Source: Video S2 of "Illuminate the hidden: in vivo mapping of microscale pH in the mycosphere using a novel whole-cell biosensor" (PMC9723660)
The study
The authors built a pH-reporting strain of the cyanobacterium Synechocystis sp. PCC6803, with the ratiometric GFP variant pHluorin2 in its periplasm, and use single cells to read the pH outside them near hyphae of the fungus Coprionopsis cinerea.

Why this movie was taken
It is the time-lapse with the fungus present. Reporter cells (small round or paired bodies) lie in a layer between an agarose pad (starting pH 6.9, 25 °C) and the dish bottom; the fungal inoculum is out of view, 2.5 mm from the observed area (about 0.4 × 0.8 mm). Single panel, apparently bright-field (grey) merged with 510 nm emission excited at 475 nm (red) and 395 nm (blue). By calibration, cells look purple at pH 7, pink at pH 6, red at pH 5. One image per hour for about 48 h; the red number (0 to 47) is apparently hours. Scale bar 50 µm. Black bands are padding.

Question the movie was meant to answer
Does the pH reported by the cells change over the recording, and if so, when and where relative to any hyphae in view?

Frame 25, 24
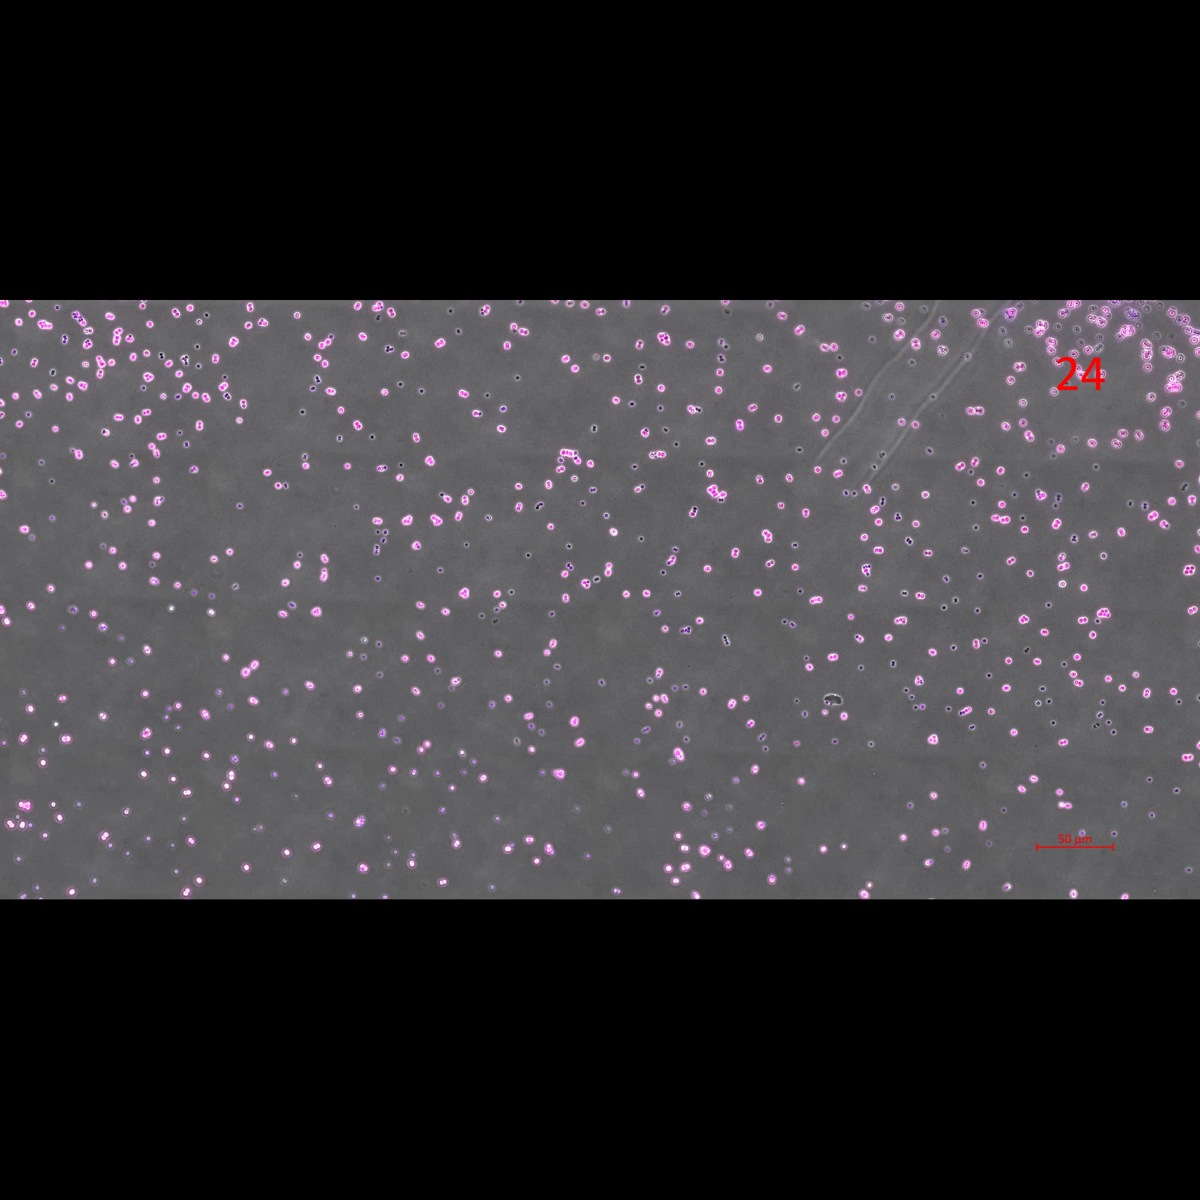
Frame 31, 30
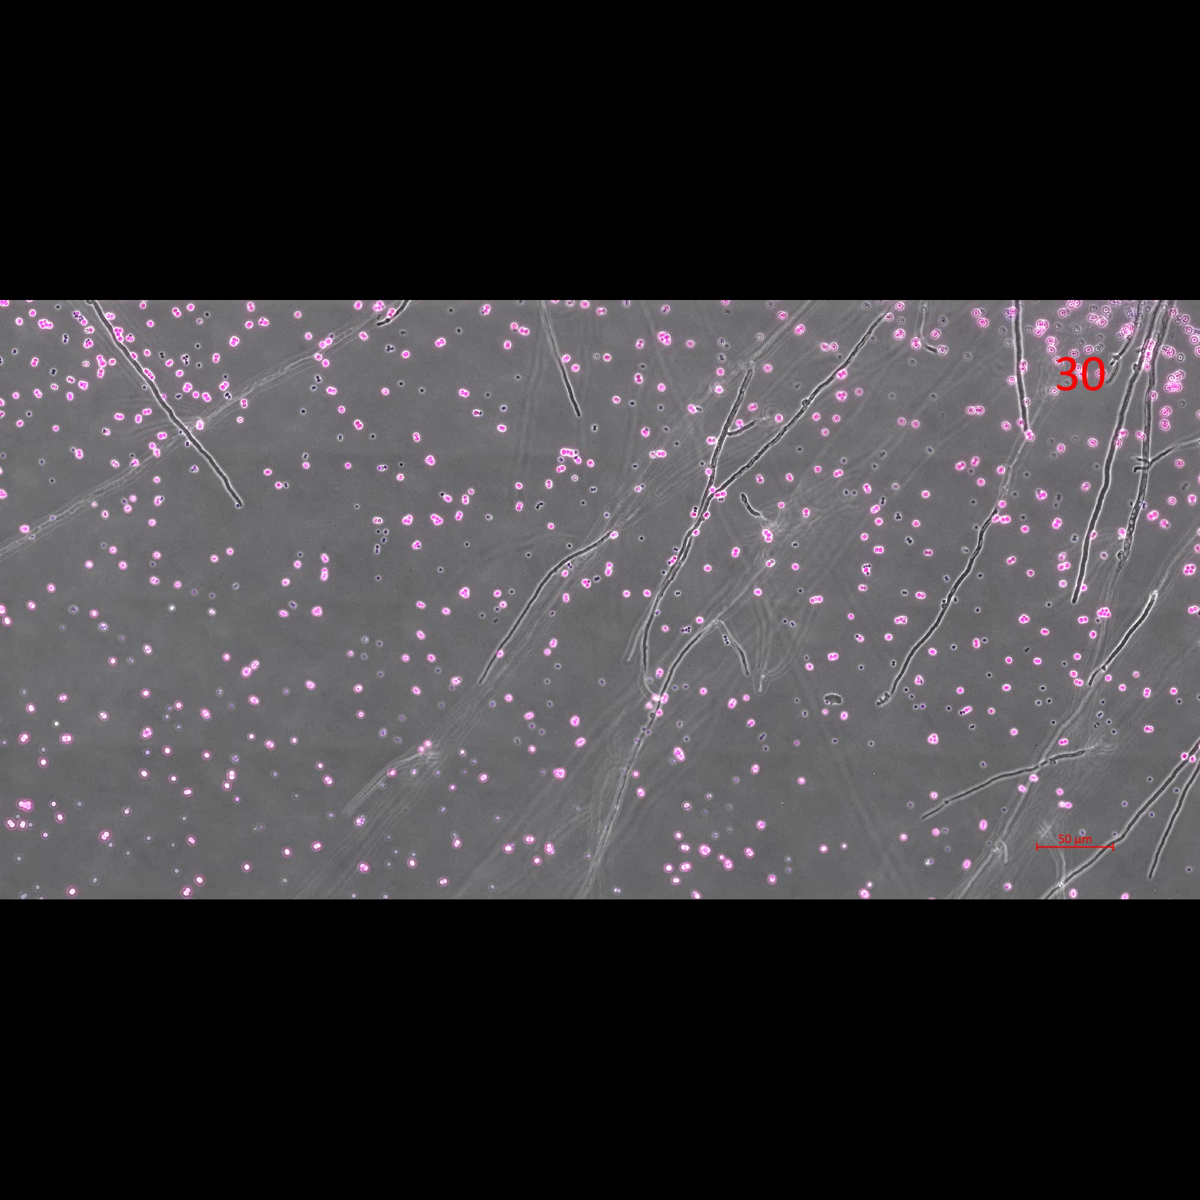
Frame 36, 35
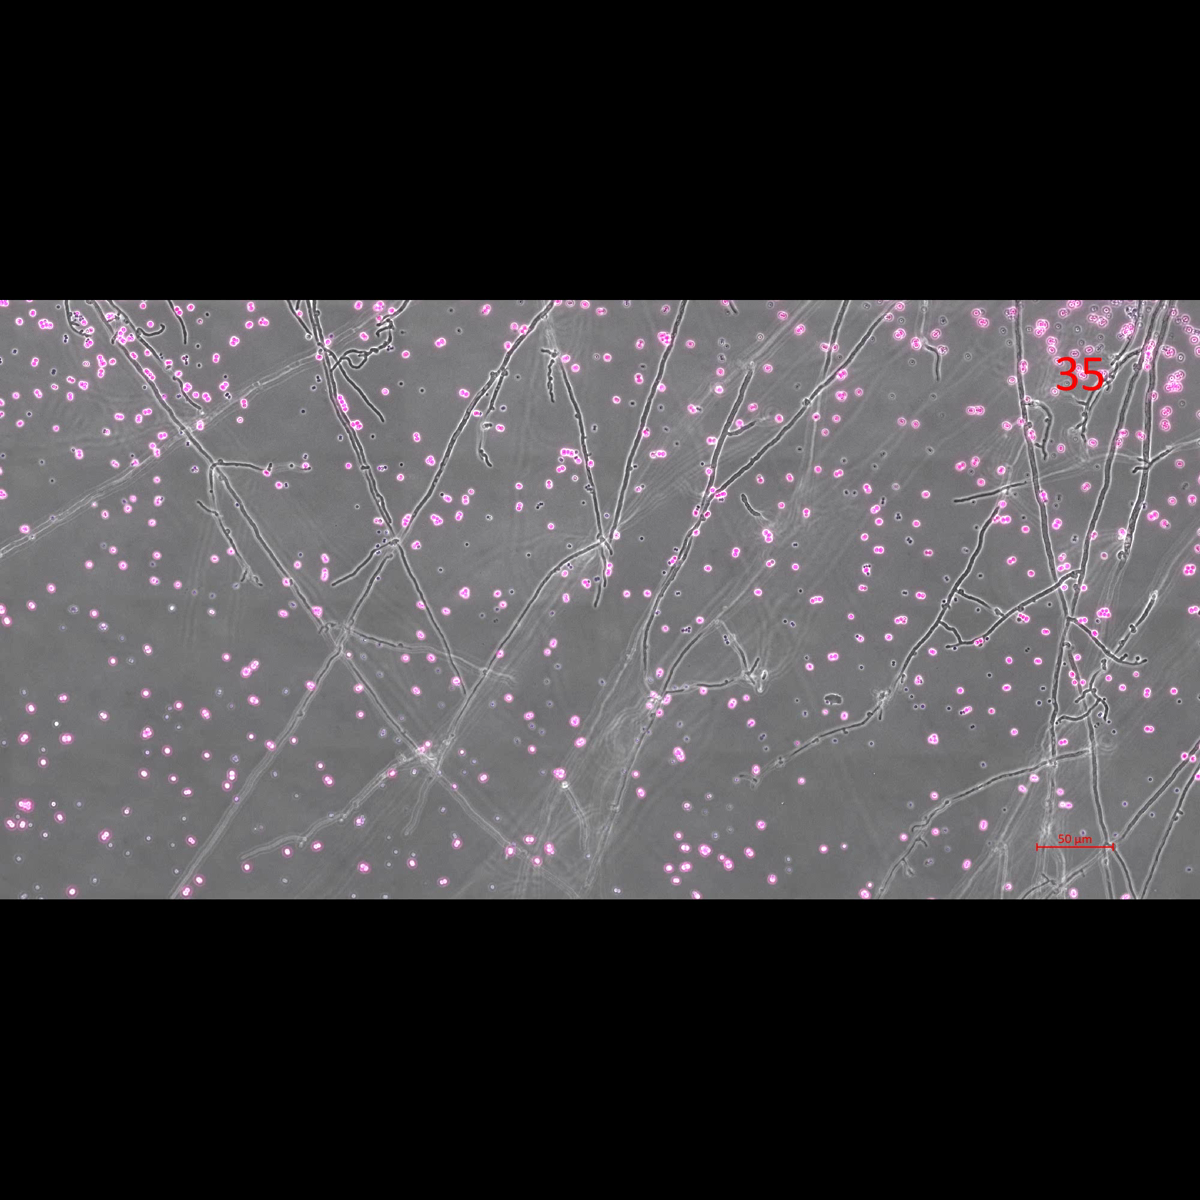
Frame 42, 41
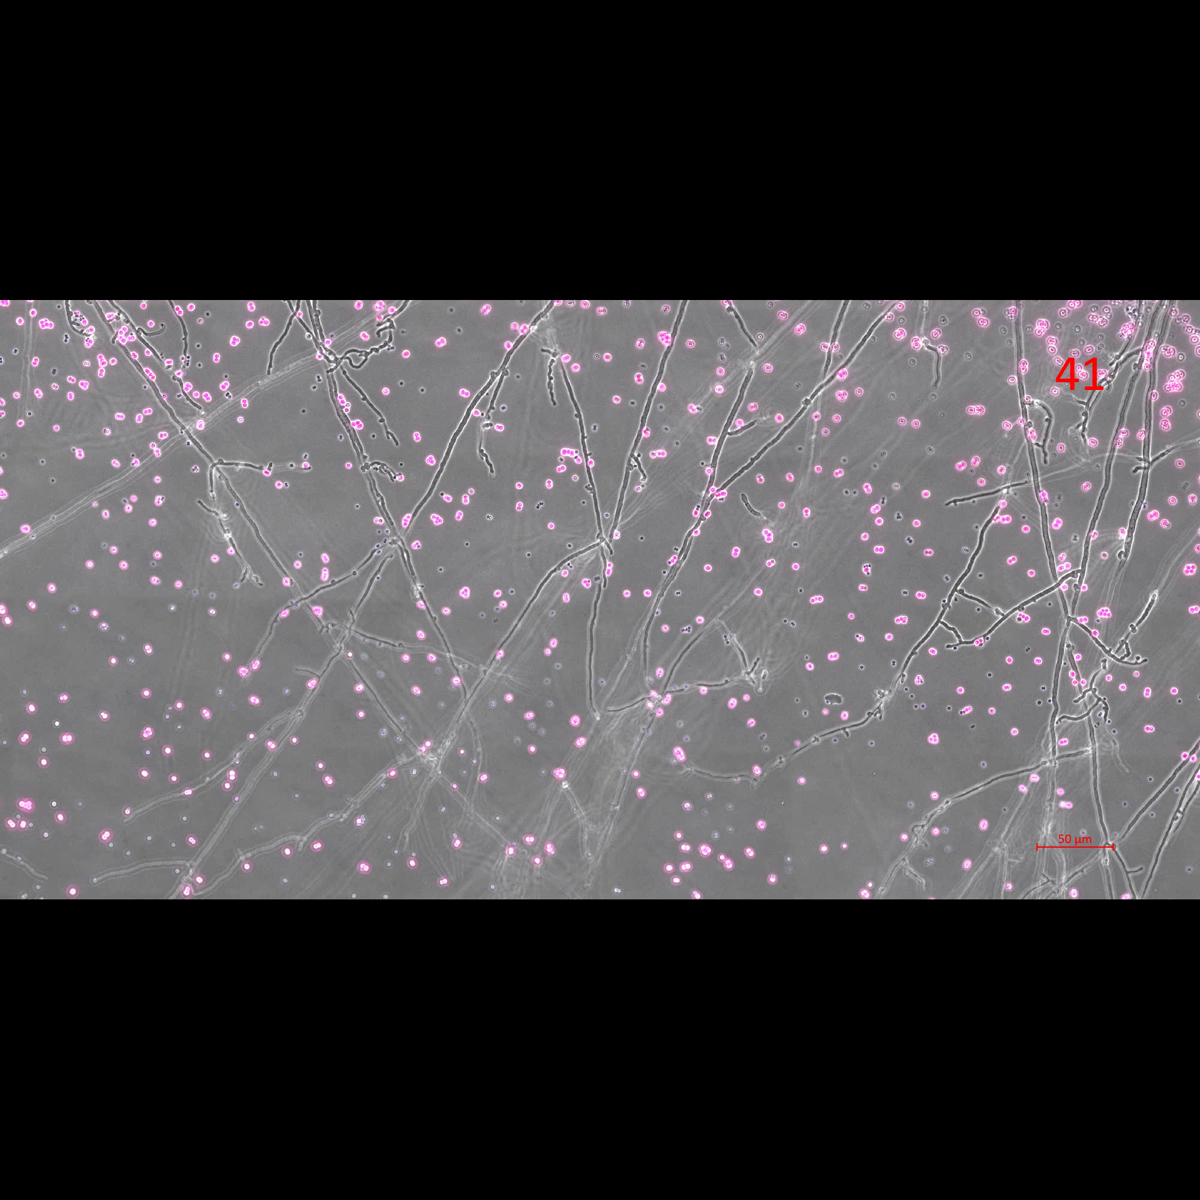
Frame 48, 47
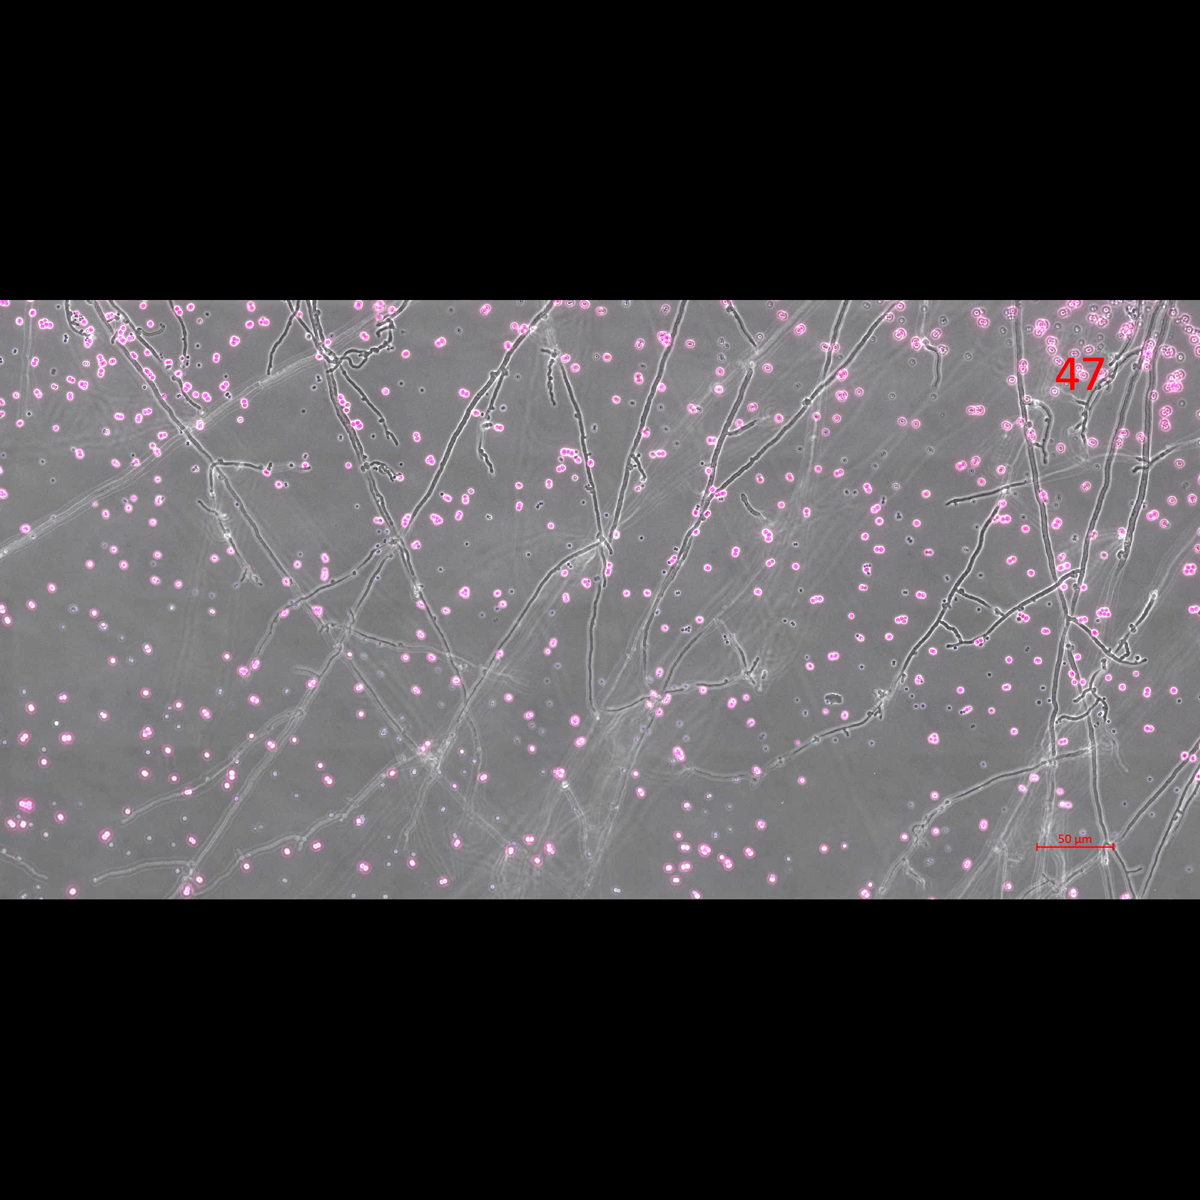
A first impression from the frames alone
Opposing side branches meet and stop, closing a loop: a candidate tip-to-tip or tip-to-peg hyphal fusion. Seen: by hour 32 a short branch from the oblique hypha and a longer one from the steep hypha have grown toward each other. The short one ends where it meets the long one, which continues. By hour 34 the long branch has turned toward the oblique hypha. By hour 35 a second short branch has emerged from that hypha almost opposite this tip, and the two ends meet. The closed polygon then stays unchanged to hour 47, while growth continues elsewhere for several hours. Established: basidiomycete colonies fuse by anastomosis, often by an approaching tip eliciting a branch on its target. Inference: the second branch's appearance within about an hour opposite an approaching tip suggests homing. The notes considered only fusion at crossings. Contact arrest or chance overlap in a confined layer remain possible.

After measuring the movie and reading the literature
Fungal side branches join neighbours, closing small loops
In a mushroom mycelium filmed once an hour, 3 of about 13 new contacts between filaments ended in a join with no visible gap, one just behind a growing tip, as expected if filaments fuse into a network; the others simply crossed, and fusion itself was not tested.

Fusion could not be tested: no cytoplasmic marker was imaged, cell walls are unresolved, and frames are an hour apart. The claim that an approaching tip elicited a branch is likewise untested. What follows concerns geometry in one movie of one mycelium.

Mushroom mycelia commonly turn a branching tree into a network by fusing hyphae. The polygon reported here is real, and is visible unannotated in the authors' Fig. 3c,d, but its two contacts differ.

At the first, a short branch already existed at frame 32. By frame 33 its tip extended beyond the point where the newer long branch touched it. By frame 34 the long branch had passed it, displacing it and leaving a far stub. The path through this contact stays bright. This is most likely a crossing, against the first reader.

The second is the better candidate. The long tip slowed from 31 to 14 to 3 µm/h. Between frames 35 and 36 a complete bridge of about 20 µm appeared and met the long branch's side 7-10 µm behind its tip, which remains as a free spur. The ends therefore do not meet. The join is about as continuous as true branch bases, while visible gaps are mostly brighter. Either hypha could have produced the bridge.

Two other loops closed in the same field: a stub linked to an opposite hypha by frame 38, and a curled fork arm reached its sibling by frame 36. The denominator matters: 3 of about 13 new in-focus contacts ended this way, about 10 were crossings, and about 20 branch ends stayed free (by eye, not blind). Joining is a minority outcome. The other two movies contain no resolved hyphae.

Best explanation: ordinary self-anastomosis, about 60% for the second contact. Contact arrest or chance abutment remain possible. Persistence adds little, because growth across the field collapses within about two hours. A simulation gave 2-3% per random branch, but the event was chosen afterwards.

The source paper discusses pH and extension rate, not fusion; supplementary images could not be opened. The nearest paper opened shows bridges carrying nuclei in Schizophyllum; directed fusion branches are established in Neurospora, and C. cinerea fuses clamp cells to pegs. What remains new is a modest, hourly example in C. cinerea, with weaker evidence than those studies.

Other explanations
Contact arrest without fusion (about 25%). For: the field stops growing within about 2 h, and touching walls would look the same. Against: no visible boundary at J2. Not excluded.
Chance overlap or abutment in a thin layer (about 15% for J2; leading for contact 1). For: about 10 of about 13 contacts are crossings. Against for J2: no arm beyond the partner, both in focus.
Reversed direction: the bridge is a branch of the long hypha that reached the oblique one. Not separable at 1 h; compatible with fusion but removes the 'elicited branch' claim.
Merge, focus or registration artefact (about 1%): drift under 1 px, bridge persists 13 frames, and the authors' Fig. 3c,d shows the same polygon.
Cytoplasm change: the oblique hypha looks vacuolated at frame 35 and homogeneous at 36, but vacuolation comes and goes in frames 32-35 and the measure is weak (SD 10 to 5). Not used as evidence.

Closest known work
Nearest: PMC10671879 (opened, passages): Schizophyllum commune, live confocal; bridges between hyphae and nuclei moving through them. Same: hyphal bridges in a mushroom-forming basidiomycete. Differs: species, mating confrontation, exchange shown. Left as new here: only an example in C. cinerea with hourly timing, and weaker evidence.
PMC3068686 (opened, passages): Neurospora fusion hyphae arise as branches, grow toward each other or other hyphae, and fuse behind the front. Same geometry; ascomycete.
PMC13075794 (opened, passages): attraction and fusion of branches in older Neurospora colonies.
PMC7035296 (opened, passages): Podospora anastomosis rates; same overlap-versus-fusion ambiguity.
PMC10287680 (opened, passages): C. cinerea clamp cell fuses to a subapical peg, whose CcCla4 assembly appears contact-induced. Same species, different structure.
PMC8229728 (opened, passages): self-fusion in fungi; cites Coprinopsis heterokaryon formation.
PMC9224906 (opened, search passages): sister pH study; no fusion passage found.

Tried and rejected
Drift as cause: rejected. Replication in the other two movies: no hyphae. Vacuole loss as fusion read-out: not specific. First path measurement had end points on halos and gave 193-207 for a true branch base; replaced by snapped end points with positive and negative controls. Hooked branch near (1040,445): path stays bright, no closure claimed. Random-branch simulation: descriptive only. Tally of contacts: most are crossings, which lowered the fusion probability from 70% to 60%.

